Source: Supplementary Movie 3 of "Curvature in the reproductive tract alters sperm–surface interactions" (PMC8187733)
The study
The authors use droplet microfluidics to enclose single bull sperm in water-based buffer droplets of different sizes, surrounded by oil with surfactant. The soft curved droplet edge stands in for the folded lining of the fallopian tube, and they film how sperm swim at different curvatures.

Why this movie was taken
It shows one sperm in a droplet of about 35 µm radius, at the small end of the sizes made. A whole bull sperm is about 70 µm long, roughly the droplet's diameter. The filmed droplet is in the centre, with parts of neighbouring droplets around it. Imaging is bright-field, with no fluorescent marker; contrast was adjusted. The channel is 62 µm high, and the authors treat motion in their droplets as mainly two-dimensional. Single panel; 121 frames, with a printed clock from 0.000 to 15.000 s (about 0.125 s per frame), described as real time. Scale bar 20 µm.

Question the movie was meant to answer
How does a sperm orient and move, relative to the droplet edge, in a droplet this small?

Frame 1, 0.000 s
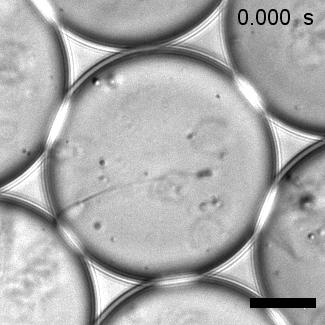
A bull sperm is a self-propelled cell: a flat head carries the DNA, a mitochondria-rich midpiece follows, and dynein motors along the axoneme bend the tail to push the head forward. In other studies, hydrodynamic and steric interactions bring such swimmers to walls and often turn them to follow the surface. Here the boundary is a soft, surfactant-covered water–oil interface enclosing a drop scarcely wider than the cell is long. The experiment asks whether the sperm can still turn along so sharply curved an edge, or whether its head meets it at a steep angle.

At this instant the flagellum crosses much of the droplet as a shallow arc, with one end at the edge and about 45 µm clearly visible. This is less than a full bull tail, so the rest is probably out of focus, tilted in depth or lost in the dark rim. Which end leads is uncertain. The dark rod at the interior end could be the head, but it is only about 4–5 µm long, roughly half the usual length unless tilted. The filament is more distinct near the edge, as a midpiece would be, so the head may instead be pressed there. Beating and swimming direction cannot be judged from one frame; the small granules are probably debris.

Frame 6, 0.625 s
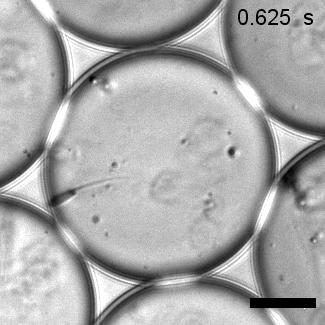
The sperm is driving its head into the droplet edge at a steep angle instead of turning to swim along it. This settles which end leads: the head was at the edge at the start, and the dark rod inside was debris, which has since separated from the tail.

The head keeps facing the same side of the droplet while swinging through roughly 40–50°, sometimes almost perpendicular to the edge. Its tip jumps up to about 10 µm sideways and back within single frames; it ends about 3 µm to the head's right of where it began, too little to tell sideways travel from swinging. Meanwhile the tail changes between S-shaped and single-bend forms, so the axoneme is actively beating; at 8 frames per second the beat frequency cannot be read. The head alternates between broad and bright and narrow and dark, probably as the flat head rolls, though defocus could contribute.

Thrust blocked by the interface probably goes into pumping fluid: one granule has moved about 10 µm and others drift in different directions, too far for Brownian motion.

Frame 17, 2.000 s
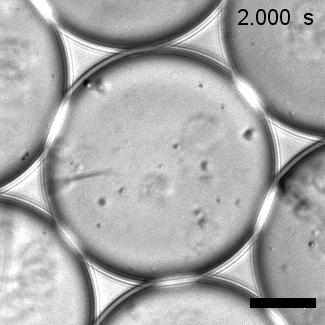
The sperm still faces the edge head-first, and its blocked thrust now appears to drive an organised flow. The head swings several micrometres back and forth along the edge, up to about 10 µm between frames, and any net shift to its right is too small to separate from the swinging. The tail still projects inward and changes between bent and nearly straight shapes.

A granule beside the tail is carried about 27 µm away from the head, roughly 20 µm/s on average. Another near the far side moves outward, while granules along the rim next to the head's right-hand flank as it faces the edge drift back toward it. This pattern supports the pumping idea: a held swimmer pushes fluid rearward, and the closed droplet makes it return along the rim, though direct tail strokes may also bat the nearest granule.

The head keeps alternating in appearance: a dark, narrow bar at 1.125 and 1.375 s and a shorter one at 1.625 s, but pale or indistinct in the frames between and at 2.000 s. It never leaves the edge, so the fading probably reflects rolling combined with a shift or tilt in depth.

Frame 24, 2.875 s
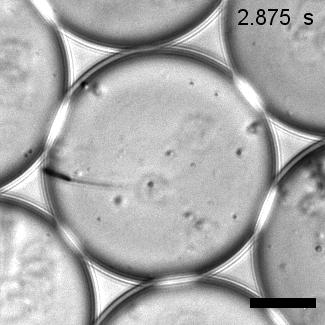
The sperm stays head-first at the edge, and its head returns to clear view every second frame, at 2.125, 2.375, 2.625 and 2.875 s, so it is alternating in posture, not detaching. In these views it is a narrow, dark bar about 8 µm long, close to a full bull sperm head, with its tip on the interface. Fading and reappearing from frame to frame fits a flat head rolling between face-on and edge-on, with some tilt in depth.

The head stays within roughly 30° of perpendicular to the edge, swinging through about 40° or more as the tail keeps changing shape. Across these four clear views the tip steps about 9 µm to the head's right and the head's centre about 5 µm. The swing back at 2.750 s shows that part of this is pivoting, but some slow sideways travel of the contact is possible.

Granules ahead of the tail stream away from the head at roughly 5–13 µm/s. Beyond it they diverge to both sides, and some drift back, now on the head's left-hand side too. This strengthens the pumping idea and suggests two recirculating loops flanking the sperm.

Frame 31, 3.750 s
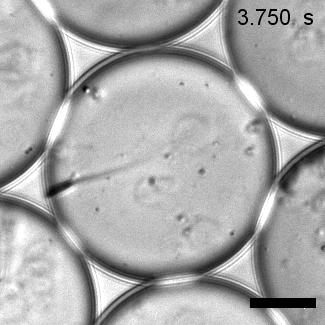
The sperm remains held head-first at the edge, and its head is pivoting, not travelling. The tip slides about 8 µm toward the head's left, largely reversing the earlier shift, while the rear of the head ends within about 2 µm of where it started. Between these ends the head swings back and forth more than once through roughly 45°, finishing only about 10° off perpendicular. A tip that slides yet stays at the edge argues against simple gluing to one spot. Tail thrust probably holds it there, because an edge this curved leaves a stiff head little room to turn along it.

The axoneme keeps bending: at 3.500 s the tail forms a long S reaching more than halfway across the droplet, and by 3.750 s it is nearly straight.

Two granules ahead of the tail move away from the head at about 13 and 18 µm/s, while others near the rim drift back on both sides more slowly, further supporting two recirculating loops.

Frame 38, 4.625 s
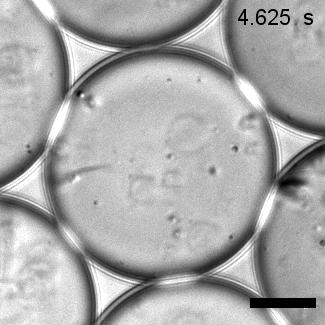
The sperm tilts sharply, yet still does not turn to follow the edge. From 3.750 to 4.250 s the head's tip slides about 7 µm back to its right, reversing the earlier leftward slide, and the head ends almost perpendicular. At 4.375 s the pale head and curved tail base lean roughly 45° from perpendicular, but one frame later the head is steep again, tilted slightly the other way. Its rear stays within about 3 µm throughout, so the cell pivots near the neck, where each tail bend probably levers the stiff head sideways. Thrust and the strongly curved edge probably trap it before a tilt can become travel along the edge.

The rearward flow persists: the granule ahead of the tail covers about 19 µm on a zigzag path, suggesting individual strokes add to a steady stream. A second granule slows from about 20 to 6 µm/s nearing the far rim, where flow must turn; others drift back toward the head at 2–5 µm/s.

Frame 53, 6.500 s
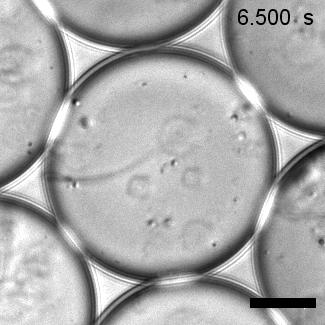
The sperm stays head-first at the edge, with its head apparently rolling about its long axis and swinging from side to side while the beating tail pumps fluid. The head is broader at 5.000 s, a narrow dark bar at 5.250 s, an oval outline at 5.500 s and a bar again at 6.250 s. An intermediate shape with a clear outline favours true rolling over defocus alone, though tilt probably explains its fading at 5.875 and 6.500 s. The tail is faint beside the edge-on head at 5.250 and 6.250 s, perhaps because the beat plane rolls with it, but it is clear at 6.000 s, so the link is not strict. The tip swings over about 11 µm, far to the head's left at 4.750 s and far to its right at 5.625 s. Whenever the head is clearly edge-on it stays within about 25° of perpendicular, although the tail base slants more steeply in between.

A granule on the head's left flank gives the clearest flow evidence yet: drawn inward toward the tail, it speeds up from about 5 to 16 µm/s. Others turn along the far rim at 5–7 µm/s or return toward the head at 2–4 µm/s. This fits fluid feeding a rearward jet and recirculating.

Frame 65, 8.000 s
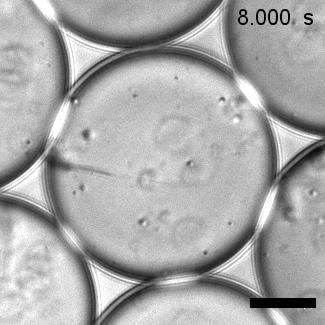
The sperm stays head-first at the edge, and its widest swings still reverse within a frame or two. At 6.750 s it tilts about 45° and the tip shifts left; by 7.000 s the tip has slid roughly 9 µm right, and by 7.125 s about 8 µm left again. It is back to the right at 7.250–7.375 s, and smaller reversals follow until 8.000 s. The tail base also slants about 40° toward the head's left at 6.625 and 7.625 s, so the levering goes both ways. The rear of the head moves less than the tip, so the neck still acts as the pivot. The head stays a dark bar at 7.250, 7.500 and 7.750 s, yet a long curved tail shows at 7.500 s, which weakens my idea that the beat plane always rolls with the head.

The recirculation persists: granules at the far rim part to opposite sides at 4–5 µm/s, and others return on both flanks at 2–3 µm/s. The main granule ahead of the tail now averages only 3–4 µm/s, perhaps off the jet axis or at another depth.

In the neighbouring droplet, a dark bar about 9 µm long at the interface turns paler and changes shape within a few frames, probably another sperm head moving at its edge.

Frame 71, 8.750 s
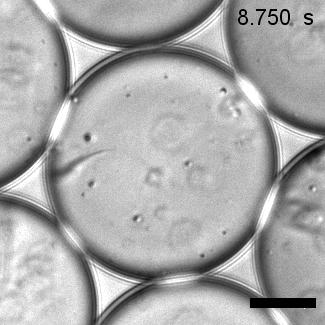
The sperm stays pinned head-first, and its sideways swings now appear coupled to its rolling. At 8.250 and 8.500 s the head is an edge-on bar about 8–9 µm long, nearly perpendicular to the edge, with a faint, almost straight tail. In the frames between and just after, the head is pale or indistinct and the tail base slants 25–45°, to opposite sides at 8.625 and 8.750 s. This revives the idea that the beat plane usually rolls with the head: edge-on, strokes would go through depth; face-on, they would lever the head sideways. At 8 frames per second, the roll rate or direction cannot be read.

The tip slides about 6 µm right and back within 0.25 s around a steadier neck.

On the head's left flank, two granules move inward from the rim at 3–4 µm/s, as if entering the jet. The sharp granule ahead of the tail slips about 1 µm toward the head, while a defocused neighbour moves about 2.5 µm away, suggesting the flow varies with depth.

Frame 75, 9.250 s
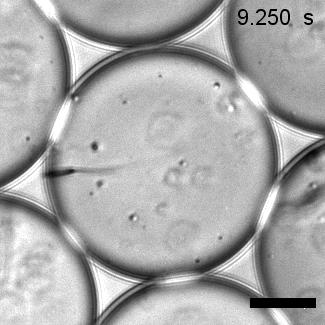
The sperm stays pinned head-first, and the link between rolling and tail bending is now clearer. At 8.875 s the head shows its face as an oval outline and the tail bends about 40° at the neck. By 9.250 s the head is an edge-on bar about 8.5 µm long, near perpendicular to the edge, with a nearly straight, fading tail. This fits a beat plane that rolls with the head. Because the face-on head stays steep while the tail slants, some tilts I inferred when the head was indistinct may have been neck flexion.

At 9.000 s the tip appears about 8 µm to the head's right and the neck about 5 µm, so the neck is not always the fixed pivot. Both largely return by 9.250 s.

Granules on both flanks move inward or rearward at 5–7 µm/s, in jerks that suggest individual strokes. Ahead of the tail, a defocused granule streams away at about 11 µm/s while a sharper one slips headward at about 3 µm/s, so recirculation probably also runs through depth.

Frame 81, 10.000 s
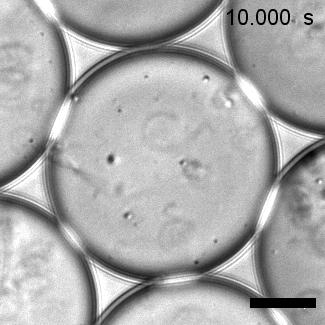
The sperm stays pinned head-first, and its tail strokes now visibly shove the surrounding fluid sideways as well as rearward. When the head is an edge-on bar, at 9.500 and 9.750 s, the tail base stays within roughly 20° of the head's line. When the head is pale or shows its oval outline, the base slants about 40–45° toward the head's right at 9.875 s, then toward its left by 10.000 s. Meanwhile the tip shifts the opposite way, about 8 µm, as expected if the head recoils against each stroke. At 9.750 s, however, the tail beyond the midpiece still curves in view, so the beat is probably not confined to one plane along its length.

During that final reversal, granules on both flanks jump about 4 and 6 µm toward the head's left, following the tail. Averaged over the interval, both move inward or rearward at about 8 µm/s, while others return along the rim at 3–6 µm/s. The steady loops thus appear to be what remains after larger back-and-forth strokes partly cancel.

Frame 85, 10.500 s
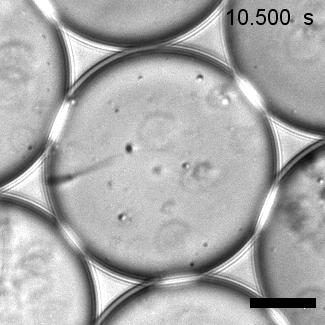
The sperm stays pinned head-first, and its tail works like a reciprocating pump: sideways displacements largely cancel while rearward ones add up. Two granules ahead of the tail zigzag away from the head, averaging about 13 and 25 µm/s. When the tail goes from slanting to the head's right at 10.250 s to its left at 10.375 s, they jump about 3.5 and 7.5 µm leftward, then mostly return by 10.500 s; a granule farther from the tail barely shifts. In such viscous flow a purely reciprocal stroke gives no net pumping, so the rearward drift probably comes from bending waves travelling down the axoneme. Other granules still return toward the head at about 3–4 µm/s.

Rolling continues: the head is an oval outline with a slanted tail at 10.250 s, then an 8.6 µm edge-on bar with the tail nearly in line. Its tip slides about 9 µm right, then 6–7 µm back, ending almost perpendicular to the edge, while the neck moves less. This is again recoil, not travel.

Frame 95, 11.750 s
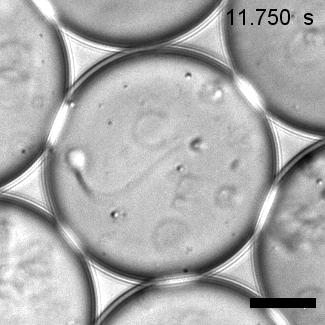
The sperm stays head-first at the edge through 11.500 s, then makes its largest reorientation so far. At 10.750, 11.125 and 11.500 s the head is an edge-on bar, nearly perpendicular, with its tip at the interface. Between these, tail bends lever it both ways: the base slants toward the head's right at 10.875 s and its left at 11.375 s.

By 11.750 s the pale, broad head and the tail base lean about 65° from perpendicular, nearly along the edge, and a deep tail bend sweeps back across the droplet. The head's centre lies about 8 µm inside the rim, so it may have briefly pulled free. Alternatively, it may have slid to another depth, where the nearly spherical interface lies farther inward. One frame cannot show whether this becomes travel along the edge or reverses like earlier swings.

Pumping continues: the main granule zigzags rearward at about 16 µm/s, while others return along the head's right-hand flank at 3–4 µm/s.

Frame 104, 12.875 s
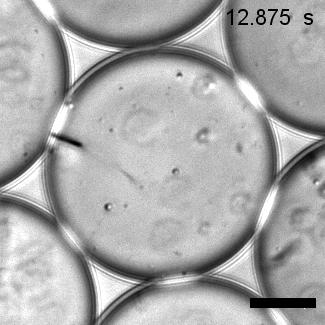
The sperm's large tilt reverses at once, but its contact with the edge then shifts clearly to its right. By 12.000 s the head is back in the rim, only about 10° off perpendicular, so the lean was a brief excursion; whether it briefly pulled free remains unknown. The tip jumps about 9 µm to the head's right by 12.125 s and, unlike earlier swings, does not return. In the edge-on view at 12.875 s the head meets the interface about 11 µm to the right of its edge-on position at 11.125 s. This is sideways travel with the head still facing outward; whether the lean triggered it is a guess.

The axoneme keeps levering the head. At 12.750 s the face-on head leans about 35° with a strongly bent tail base; one frame later it is an edge-on bar about 9 µm long, nearly perpendicular, with a faint, straighter tail. Thrust probably keeps pressing it against an edge too curved to turn along.

Recirculation persists but is uneven: the granule that had zigzagged rearward slows to about 4 µm/s and turns toward the head's right, others move along the far rim at 3–5 µm/s, and a sharp granule on the left flank returns headward at about 3 µm/s.

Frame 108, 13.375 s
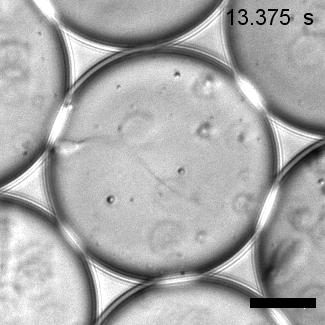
The sperm stays head-first at its new place on the edge and repeats nearly the same posture after three frames. The head is an edge-on bar near perpendicular at 12.875 s, partly rolled with a long arched tail at 13.000 s, and broad and pale at 13.125 s, with the tail base curved the other way and the neck about 5 µm to the head's left. The bar then returns within about 1 µm, and the arched tail follows at 13.375 s. Rolling, bending and recoil may thus belong to one cycle. Over much of the earlier movie the bar came back every second frame, so this short repeat does not prove a fixed rhythm, and sparse sampling cannot say how many beats it spans, or whether the head rotates or rocks.

Granules reveal the pump's net output. One behind the tail zigzags rearward at about 12 µm/s. Two flanking granules shift about 1–1.5 µm toward the head's right whenever the arched posture appears, yet also advance rearward or inward between repeats. Rim granules creep headward at 1–2 µm/s.

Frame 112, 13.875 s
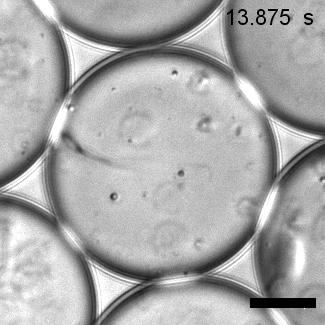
The sperm stays pinned head-first and its motor cycle keeps running, but the neat three-frame repeat breaks. An edge-on head was due at 13.625 s; instead the head is pale with the tail slanting strongly toward its left. The dark bar comes back at 13.750 s, 0.5 s after the last one. My inference that a whole number of cycles fits 0.375 s therefore held only briefly: either the beat and roll rates vary, or sparse sampling slips against a steady rhythm.

At 13.875 s the head shows its oval outline and a curved tail base. Its tip has swung about 8 µm to the right while the neck moved only about 2 µm, so this is recoil about the neck. At 13.625 s, however, the neck itself shifted about 4 µm.

Granules on both flanks lurch leftward with the slanted tail, then 2–3 µm back, while two still net 9–10 µm/s inward or rearward. Others creep headward along the right-hand rim at 2–4 µm/s, so recirculation persists despite the irregular rhythm.

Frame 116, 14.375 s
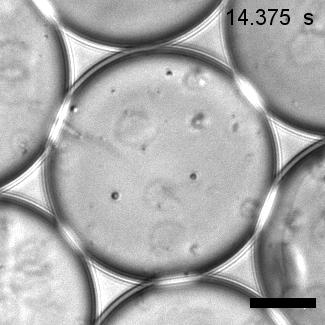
The sperm stays head-first at the edge, but its rolling and tail bending are coupled more loosely than I suggested. The head is an edge-on bar about 8–9 µm long at 14.000 s, with almost no tail visible, and edge-on again at 14.250 s, yet now with a clear tail bent roughly 20–25° toward the head's left. An edge-on head therefore does not reliably mean that strokes run through depth; the beat is probably three-dimensional, or bend and roll phases slip. Bars are again 0.25 s apart, as over much of the movie, after recent gaps of 0.375 and 0.5 s, so the apparent cycle depends on sparse sampling.

At 14.125 s the broad, pale head's tip sits about 8 µm to its left while the neck moves about 3 µm; the tip then returns, so this swing is recoil. Between the edge-on views at 13.250 and 14.250 s, however, the contact has crept about 3 µm farther to the head's right.

A granule on the right flank jumps about 3 µm rightward as the tail slants that way, then 4 µm back when it reverses. It still nets about 9 µm/s, mostly rearward, while others creep headward along the right-hand rim at about 3 µm/s.

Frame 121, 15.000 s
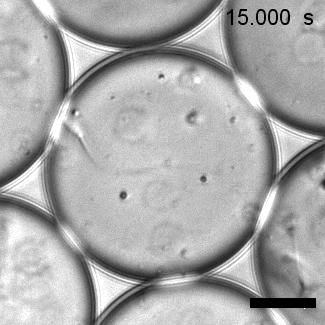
The sperm ends the movie still driving head-first into the edge with its motor active, but not where it began. Its contact now lies about 27 µm of arc to the head's right of its edge-on position at 0.375 s, far more than any single swing. It has thus travelled sideways around the droplet without turning along it. At 14.500 s the pale, broad head shifts toward its left as the tail slants the other way. By 14.625 s it is an edge-on bar, within about 25° of perpendicular to the edge, with a clear tail curving left, so bending and rolling again keep no fixed pairing. By 15.000 s the tip has slid about 6 µm right from the frame before, while the neck moved less, consistent with recoil on top of the slow shift. The tail base slants about 35–40° left, then the tail bends back and runs inward. Such opposing bends fit waves travelling down the axoneme, the kind needed for net pumping.

A granule ahead of the tail zigzags rearward at about 14 µm/s, jumping roughly 4 µm leftward with the final stroke. Others return headward along both flanks at 4–6 µm/s. Thrust probably holds the head against an edge too curved to follow, while the tail stirs the droplet.

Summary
The sperm's axoneme keeps bending for all 15 s, driving the head into a soft edge that it does not cross. The head is already at the edge at 0.000 s and stays steep to it while swinging, its tip moving up to about 10 µm between frames, and alternating between broad and edge-on views. Its largest lean, about 65° from perpendicular at 11.750 s, reverses by 12.000 s.

The head is held at the edge but not fixed to one spot. Between like edge-on views at 0.375 and 14.625 s its contact moves about 27 µm of arc to the head's right (about 43° around the droplet). Most of this comes in two bouts, about 11 µm by 2.875 s and about 11 µm between 11.125 and 12.875 s; in between, the contact shifts only about 3 µm. The droplet and its neighbours stay in place, and a rim granule moves the opposite way, toward the head, so stage drift or whole-droplet rotation is unlikely. Thrust that cannot advance the cell probably pumps fluid rearward, and granules return along the rim in loops on both sides.

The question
The movie answers clearly for orientation in this one cell: the sperm faces the edge, usually within about 25–30° of perpendicular when its head is clearly seen, rather than swimming along it. The frames at 3.750, 9.250 and 12.875 s show this best; 11.750 s shows the brief exception. The authors call this behaviour compass-like.

For motion, the head swings side to side while its contact shifts sideways at about 2 µm/s on average. The study's other movies give a comparison. In a 40 µm droplet another sperm also points its head at the edge, yet sweeps more than once around it at about 40 µm/s. In a 110 µm droplet a sperm lies along the edge and follows it at about 28 µm/s. This fits stronger curvature favouring a head-on posture, but facing the edge does not by itself mean staying put, and one cell per size cannot prove the cause. Poor depth information and 8 frames per second also hide the beat and any tilt.

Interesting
1. The head shifts toward its right while facing the edge. The displacement is fairly certain because it exceeds the recoil; its cause is a guess. An asymmetric beat, rolling against the interface or droplet flow could produce it. The sperm in the 40 µm droplet moves toward its left, so one fixed handedness looks unlikely. Test: track many sperm for longer, scoring direction, with tracers to measure background flow.

2. The head alternates between edge-on and broad (12.750–12.875 s), often every second frame, with only loose coupling to tail bending. Rolling is likely: bovine sperm roll in still, thin medium, and pulses in head brightness have been used to score it [PMC8387022]. Full rotation versus rocking is unresolved here. There, rolling sperm align with rigid walls and swim along them, so a rolling cell that stays head-on would point to the boundary's curvature or softness. Test: high-speed three-dimensional imaging at several hundred frames per second, at soft and rigid edges of equal curvature.

3. The trapped sperm appears to stir its droplet: granules often zigzag rearward at about 10–25 µm/s and return at 2–6 µm/s. Pumping is likely; the three-dimensional loop shape is uncertain. In narrow oviduct folds such flow might mix local signals, which is speculative. Test: particle velocimetry with tracer beads, comparing active and immotile sperm.

